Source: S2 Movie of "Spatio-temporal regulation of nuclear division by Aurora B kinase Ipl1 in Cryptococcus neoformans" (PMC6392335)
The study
The authors study nuclear division in the budding yeast Cryptococcus neoformans, a human fungal pathogen, and ask what the Aurora B kinase Ipl1 does in it. They use live-cell imaging, mutants and computer simulations.

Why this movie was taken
It compares the nucleus in living budded cells with and without Ipl1. Left panel ("Wild-type"): control cells. Right panel ("Mutant"): cells whose IPL1 gene is under the GAL7 promoter, which is on in galactose and off in glucose; they were moved to glucose medium for several hours before filming to deplete Ipl1 (the methods say 4 h for live imaging, the results say 8 h). Green is GFP-tagged histone H4, marking the nucleus; grey is transmitted light showing cell outlines. The larger cell is the mother and the smaller outgrowth its bud (daughter). Cells sat on an agarose patch with glucose at 30°C. Confocal stacks (0.5 µm steps) are shown as maximum projections, one per 60 s; the printed clock runs from 0 to 64 min. Scale bars 5 µm.

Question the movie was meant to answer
Where is the nucleus over time relative to mother and bud, what happens to it, and do the two panels differ in this or in its timing?

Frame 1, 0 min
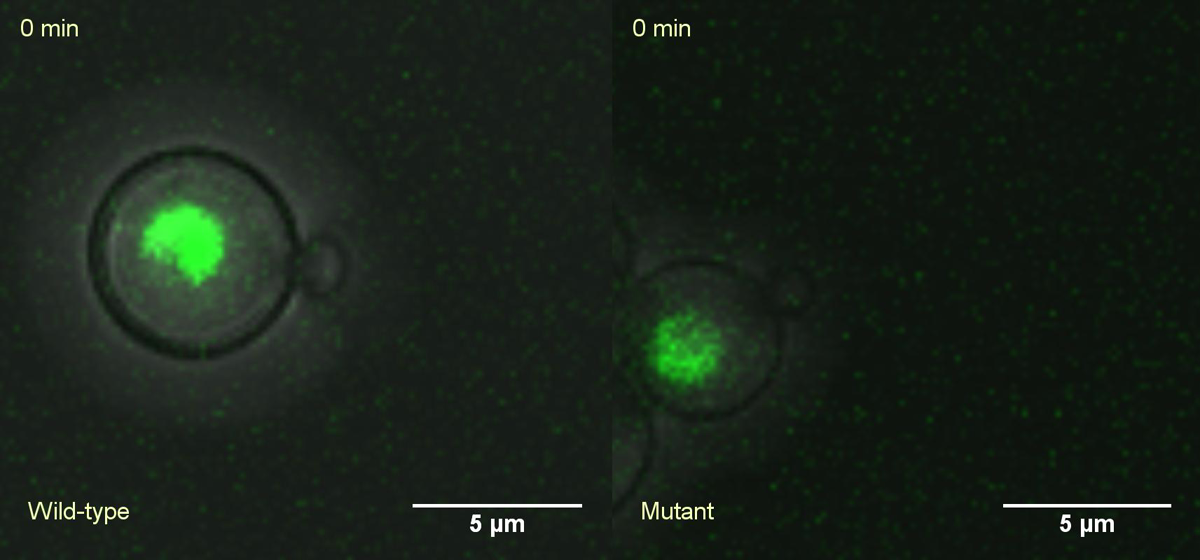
Each *Cryptococcus* cell must deliver one genome into a bud that it builds before dividing its nucleus. GFP-histone H4 labels the chromatin, so it reports where the nucleus is and how compact it is, but the spindle and cytoplasmic microtubules are unseen. In earlier work on this yeast, microtubule-organizing centres lie scattered in interphase and gather, probably into a spindle pole body, before the chromatin moves in a microtubule-dependent way into the daughter (PMC6034078). Dynein probably supplies the pull: knockdown cells that lost dynein spots had faulty migration, and restoring the dynein regulator Pac1 rescued it (PMC11142667). The nuclear envelope partly opens, the chromosomes condense, and the spindle divides them inside the bud, sending one set back to the mother. *Saccharomyces cerevisiae*, by contrast, typically divides its nucleus across the neck. Aurora B (Ipl1) is best known for releasing faulty kinetochore–microtubule attachments. The depletion tests whether it also affects when or where the nucleus moves and divides.

Both cells are now early in budding, with buds about 1.5 µm wide on mothers of about 6 µm (wild type) and 4.5 µm (Ipl1-depleted). Each keeps a single, broad chromatin mass in the mother, away from the neck, as expected before mitosis. The notch in the wild-type mass is possibly the histone-poor nucleolus. The depleted cell's chromatin is dimmer and grainier, but the wild-type signal is saturated, so brightness cannot be read as a difference in histone amount or condensation. The similar bud stage gives a fair start for comparing timing.

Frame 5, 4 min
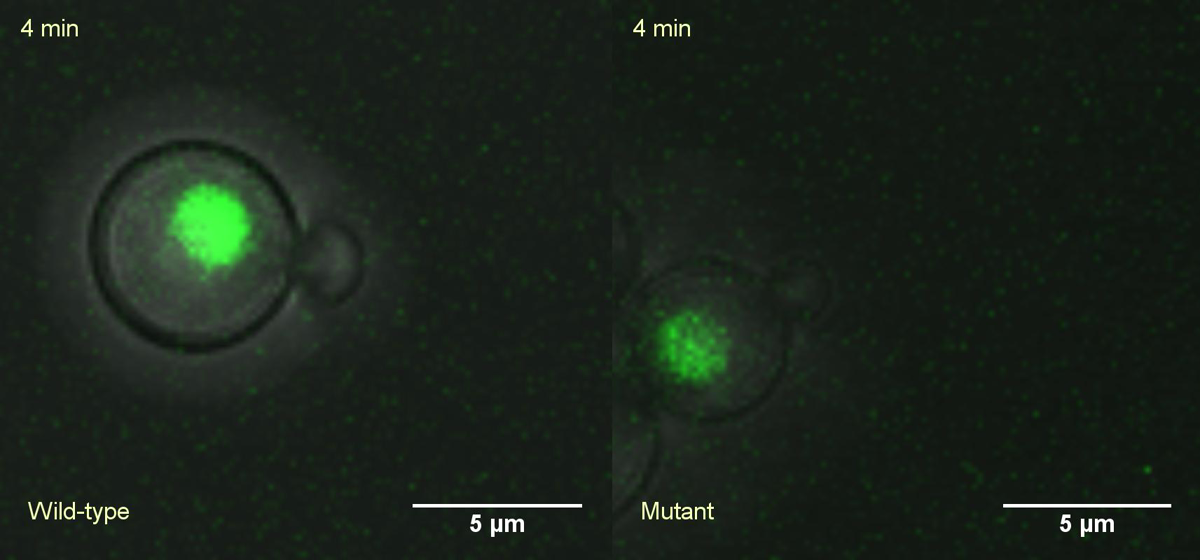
Both cells are still building the bud before mitosis. The wild-type bud lengthens from about 1.5 to 2 µm and the Ipl1-depleted bud also enlarges slightly, so Ipl1 depletion has not stopped bud growth in this cell. Histone H4 stays in one broad mass in each mother, with no clear condensation or division.

The wild-type nucleus is mobile: it rounds up, then between 3 and 4 min shifts about half a micrometre toward the bud side of the mother, though not straight at the neck. Cytoplasmic microtubules probably push and pull on it, but one step cannot separate the start of migration from ordinary jostling. The depleted cell's nucleus keeps its place within its mother; its small displacement matches the drift of the whole cell. This is too early to call a delay.

The wild-type notch filled within a minute, so nuclear rotation or deformation may explain it, and my nucleolus reading is weaker.

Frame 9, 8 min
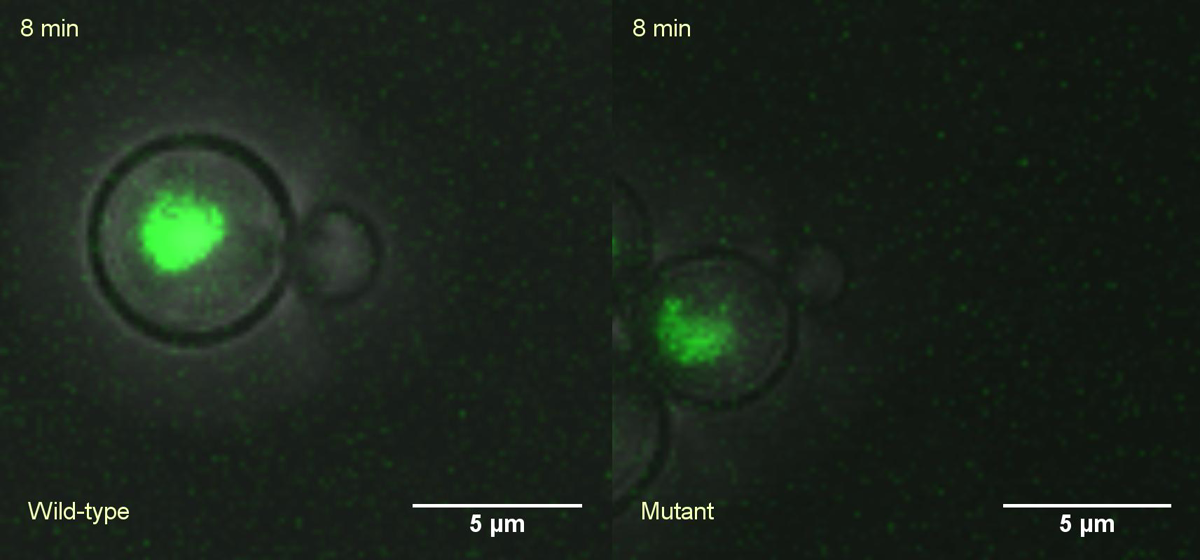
The wild-type nucleus is still roaming in the mother rather than migrating into the bud. It drops toward the mother's centre by 5 min, then backs away from the neck, ending about 0.8 µm farther from the bud than at 4 min. The earlier step toward the bud therefore was probably not the start of migration. Cytoplasmic microtubules probably push and pull it in turn, with no sustained bud-directed force winning yet.

The bud meanwhile widens to about 2.5–3 µm, whereas the Ipl1-depleted cell's bud remains under 2 µm, so by bud size the depleted cell may now be slightly behind. Its nucleus stays on the side of the mother away from the bud.

Both nuclei show a histone-poor indentation: at the wild-type nucleus's edge from 6 min, and in the depleted one by 7–8 min. That its return persists makes a nucleolus plausible again, though folding or rotation would look similar. Neither mass has clearly condensed or divided.

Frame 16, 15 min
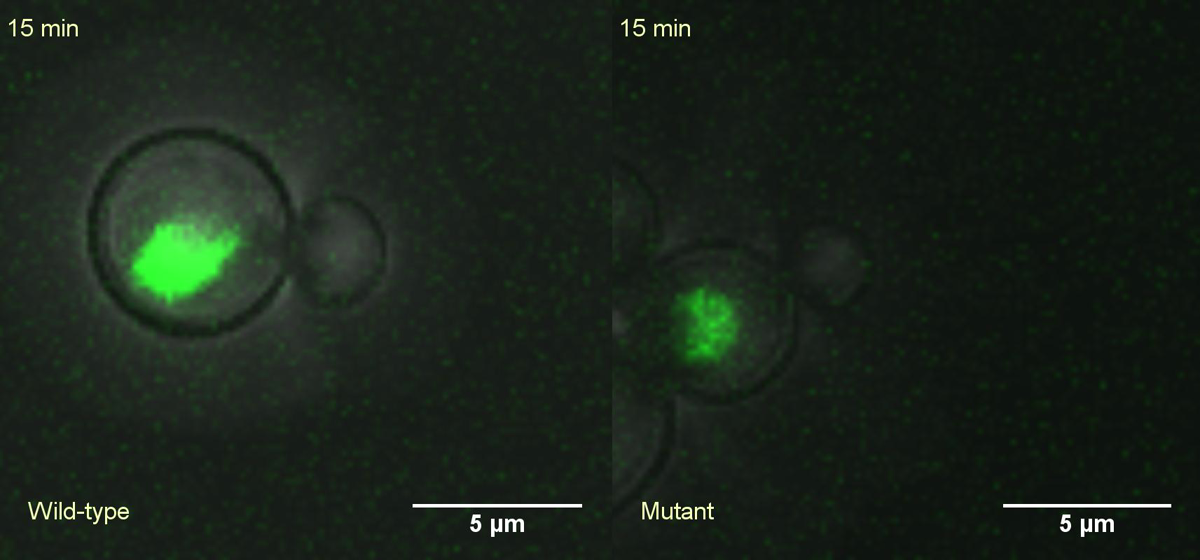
The wild-type nucleus is being tugged toward the bud repeatedly but not yet carried in. At 9 min its chromatin draws out a point toward the neck, and by 10 min the whole mass has shifted roughly half a micrometre or more that way. By 12–13 min it has retreated deeper into the mother. At 15 min it is stretched again, one tapered end facing the neck and the bulk lagging behind. Such a tip suggests force on one spot, probably gathered microtubule-organizing centres or the spindle pole body pulled by dynein on bud-directed microtubules, though unseen pushing or plain deformation could also shape it. The first pull did not hold, so I would not call the second the start of migration.

The Ipl1-depleted nucleus stays in the mother without bud-directed stretching. Its indentation fills by 12–14 min and reappears at 15 min, when the mass looks narrower, more consistent with turning or reshaping than with confirmed condensation. Its bud reaches about 2.5 µm against roughly 3 µm in wild type, so it may simply be at an earlier stage.

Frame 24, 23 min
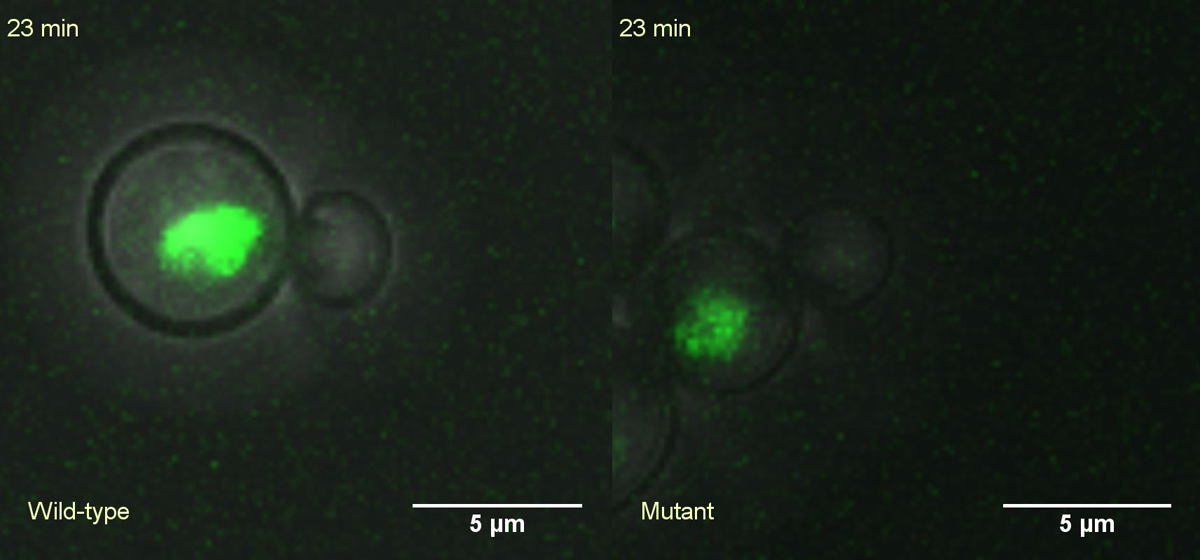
The wild-type nucleus is still in a tug of war, but the balance has shifted toward the bud. The pull at 15 min fails, as its tip is lost by 16 min. A fine chromatin point reaches toward the neck at 18 min and is gone at 19 min. By 20 min the mass is stretched across the mother–bud axis, so force does not come only from the bud side. At 23 min it lies along that axis, its front about 1 µm from the neck and closer than at 15 min. Dynein pulling on microtubules probably explains this, but the nucleus has not entered the bud, and earlier advances reversed. The histone-poor pocket now trails, suggesting the nucleus turns as it moves.

The Ipl1-depleted bud grows to about 3 µm and closes the gap with wild type by about 20 min, while its nucleus stays slightly on the mother's far side without a bud-directed tip. Bud size therefore no longer readily explains the difference, though one cell cannot establish a delay. Neither nucleus has clearly condensed or divided.

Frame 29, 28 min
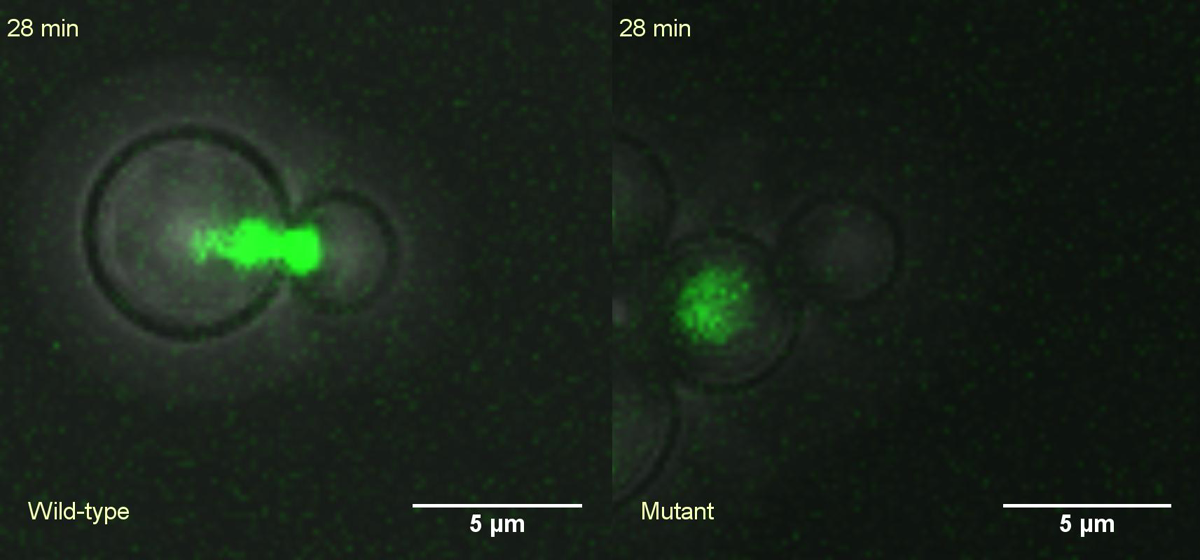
The wild-type nucleus is now migrating into the bud, after one more failed pull. It recoils from the neck at 24 min, then narrows into a wedge whose tip reaches the neck by 25–26 min. By 27 min a thin chromatin finger extends about 1 µm into the bud while the bulk lags. At 28 min the front is no deeper, but far more chromatin has passed through, leaving a grainy tail in the mother. Pulling at the spindle pole body by bud-anchored dynein probably leads, dragging the rest through. The dumbbell is one mass pinched by the neck, not two separating sets, so this is not yet division. Its narrowing could reflect squeezing or condensation; saturation hides which. The tail may be lagging chromatin or histone escaping an opening envelope.

The Ipl1-depleted nucleus reaches the mother's centre by 26–27 min and then slips slightly to one side, without a tip or a sustained approach to the neck. Its bud, about 3.3 µm, still matches wild type, so bud size does not explain the lag.

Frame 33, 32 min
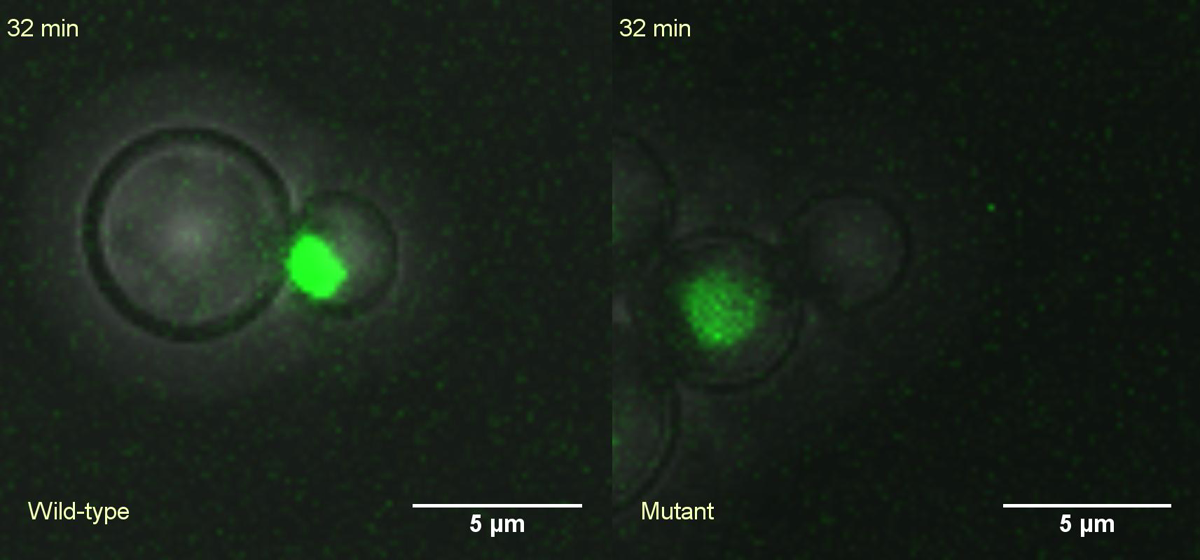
The wild-type cell has finished moving its genome into the bud, about five minutes after the first chromatin finger crossed the neck. Most of the mass is through by 29 min, with a small separate speck left about 2.5 µm behind in the mother. By 30 min that speck is gone, while a connected tail over 1 µm long still reaches back through the neck; it shrinks to a speck beside the neck by 31 min, and the mother holds no clear chromatin at 32 min. The tail's inward retraction fits lagging, still-attached chromatin, but the isolated specks could also be histone that disperses once the envelope opens. Sustained dynein pulling from the bud probably supplies the force.

The single mass is now compact, roughly 1.5 by 2 µm, even though it is no longer squeezed by the neck. Saturation should enlarge its outline, so condensation becomes more likely. The genome has relocated whole before any visible division.

The Ipl1-depleted nucleus remains rounded in the mother, with neither a tip nor clear compaction, beside a bud of similar size.

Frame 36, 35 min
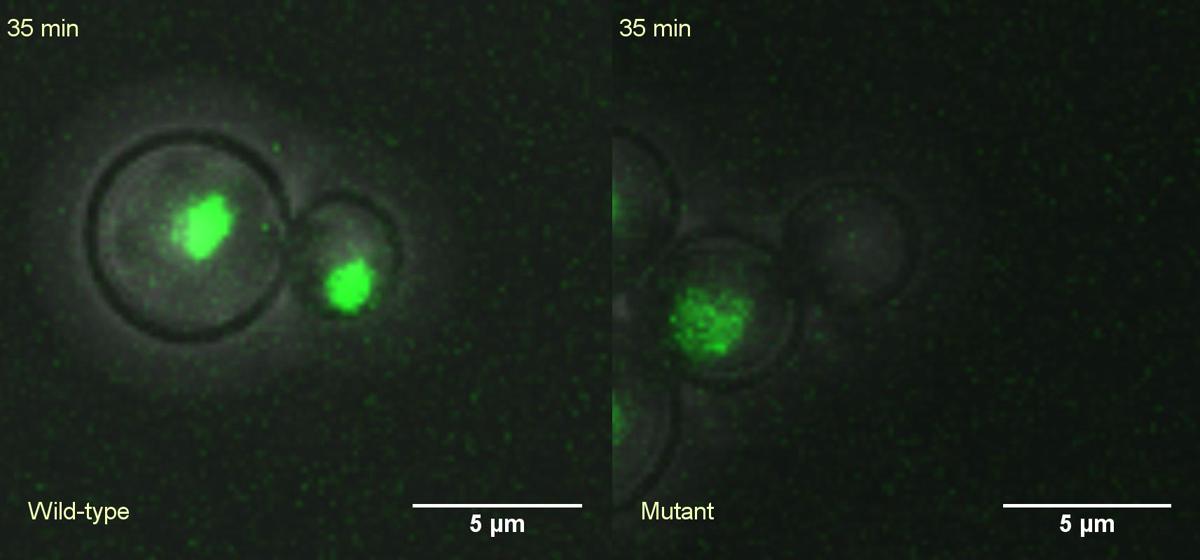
The wild-type cell divides its chromatin inside the bud and returns one set to the mother. At 33 min the compact mass stretches into a two-lobed bar nearly 3 µm long, from the neck into the bud, which is probably early anaphase. By 34 min two separate masses of similar size lie over 4 µm apart, the mother's having travelled about 3.5 µm in a minute. Spindle elongation, probably helped by dynein pulling from the mother cortex, would explain such speed. By 35 min the mother's set settles about 1 µm back toward the cell's centre, perhaps as that pull relaxes, while the bud's set moves deeper. The mother set's fuzzier edge may be early decondensation, although defocus could also contribute.

The Ipl1-depleted chromatin remains one broad, grainy mass in the mother, neither compacting nor approaching the neck. Its bud, at least as large as the wild-type bud, makes delayed or blocked mitotic entry or nuclear migration more plausible, but its starting stage is unknown.

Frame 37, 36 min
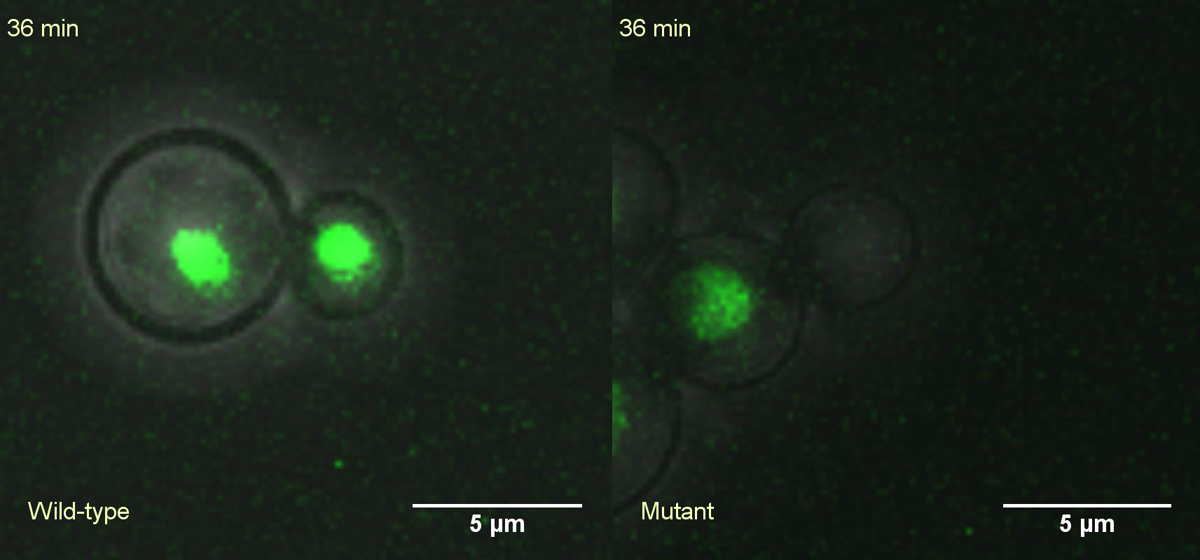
The wild-type cell has stopped driving its two chromatin sets apart and is now repositioning each one in its own compartment. The bud's set swings about 1 µm from the cortex back to the bud's centre, and the mother's set moves almost as far sideways without approaching the neck. They are now roughly 4.2 µm apart, down from about 4.7, so the bud set's deeper position at 35 min was brief. The spindle has probably stopped elongating and may be disassembling, leaving cytoplasmic microtubules to push and pull each set independently.

Both sets have a dim, ragged fringe. In the bud it trails behind the moving mass, so it may be lagging or loosening chromatin; decondensation is not yet established.

The Ipl1-depleted nucleus shifts about 0.6 µm, partly toward the neck, and becomes rounder and slightly narrower. Without a drawn-out tip, this is probably jostling or turning, and one frame cannot show that migration or condensation has begun.

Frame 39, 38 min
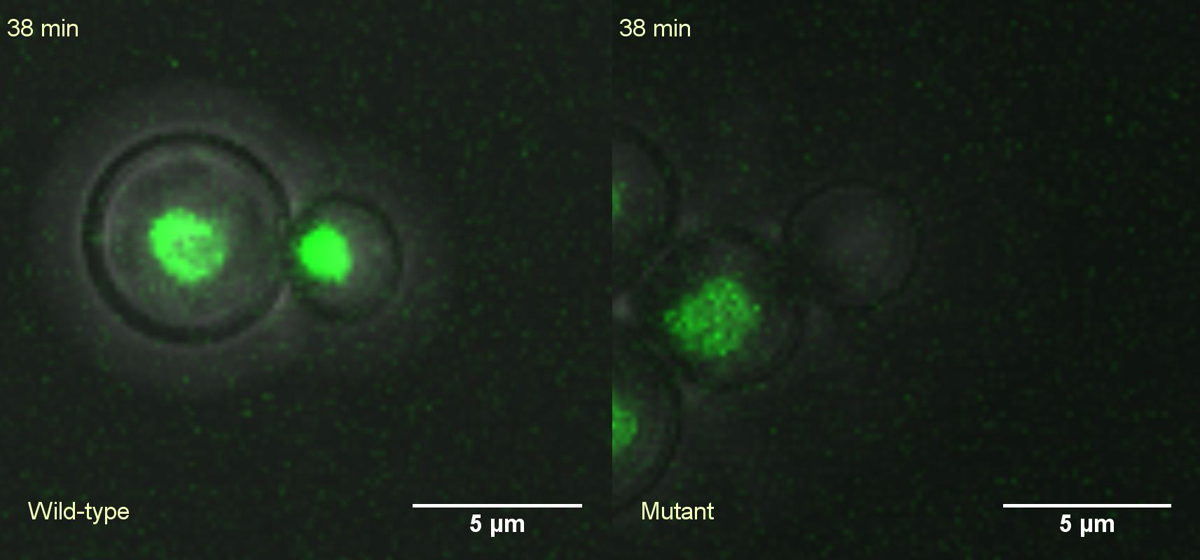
The wild-type cell is probably rebuilding an interphase nucleus in the mother. The mother's set stretches across the mother-bud axis near the cortex at 37 min, then recentres by 38 min and spreads to about 2.2 µm from roughly 1.7 µm at 36 min. Its interior drops below saturation in patches, so loosening chromatin now looks likelier, although turning a flattened mass face-on could contribute. The bud's set stays near 1.6 µm across and evenly bright, moving sideways and then about 0.5 µm toward the neck. Separation rises to about 4.6 µm and returns to about 4.1 µm, consistent with independent repositioning by cytoplasmic microtubules rather than renewed spindle elongation.

The Ipl1-depleted nucleus broadens again to nearly 3 µm and moves back from the neck, so its narrowing at 36 min did not begin lasting condensation or migration. Its bud, now almost 4 µm wide, exceeds the wild-type bud (about 3.5 µm), making a lag in budding a poor explanation.

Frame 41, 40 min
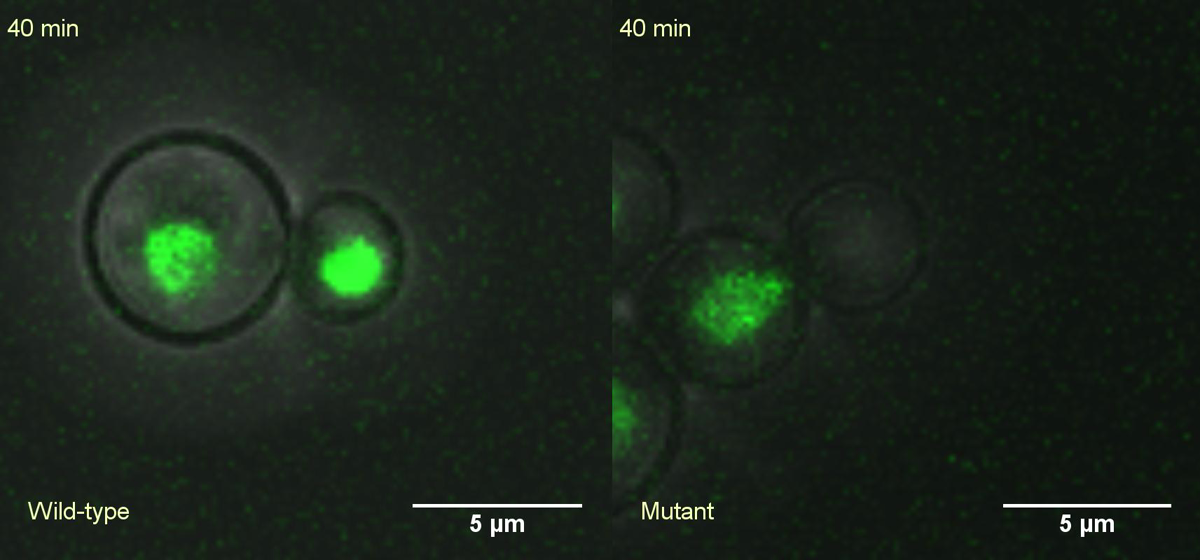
The Ipl1-depleted nucleus is now being drawn toward its bud, the first clear pull in this cell. Its chromatin narrows and shifts about 0.7 µm from the mother's far side by 39 min. At 40 min it stretches along the mother-bud axis, with a tapered tip within about half a micrometre of the neck and the bulk trailing. The tip suggests force at the spindle pole body, probably from dynein on microtubules reaching the bud, so that machinery still seems able to engage. The wild-type tip reached the neck about 14 min earlier, beside a smaller bud, which fits a delay rather than a complete block. Wild-type pulls often failed, though, so this is not yet migration, and the chromatin stays broad and grainy.

The wild-type mother's set moves toward the neck, then back, becoming still patchier, which strengthens the case for decondensation. The bud's set moves away from the neck and is also enlarging, to about 1.4 times its area just after separation, so it may be loosening too; saturation hides its interior. Their separation dips to 3.8 µm, then reaches about 5.1 µm; independent repositioning remains likelier than renewed spindle elongation.

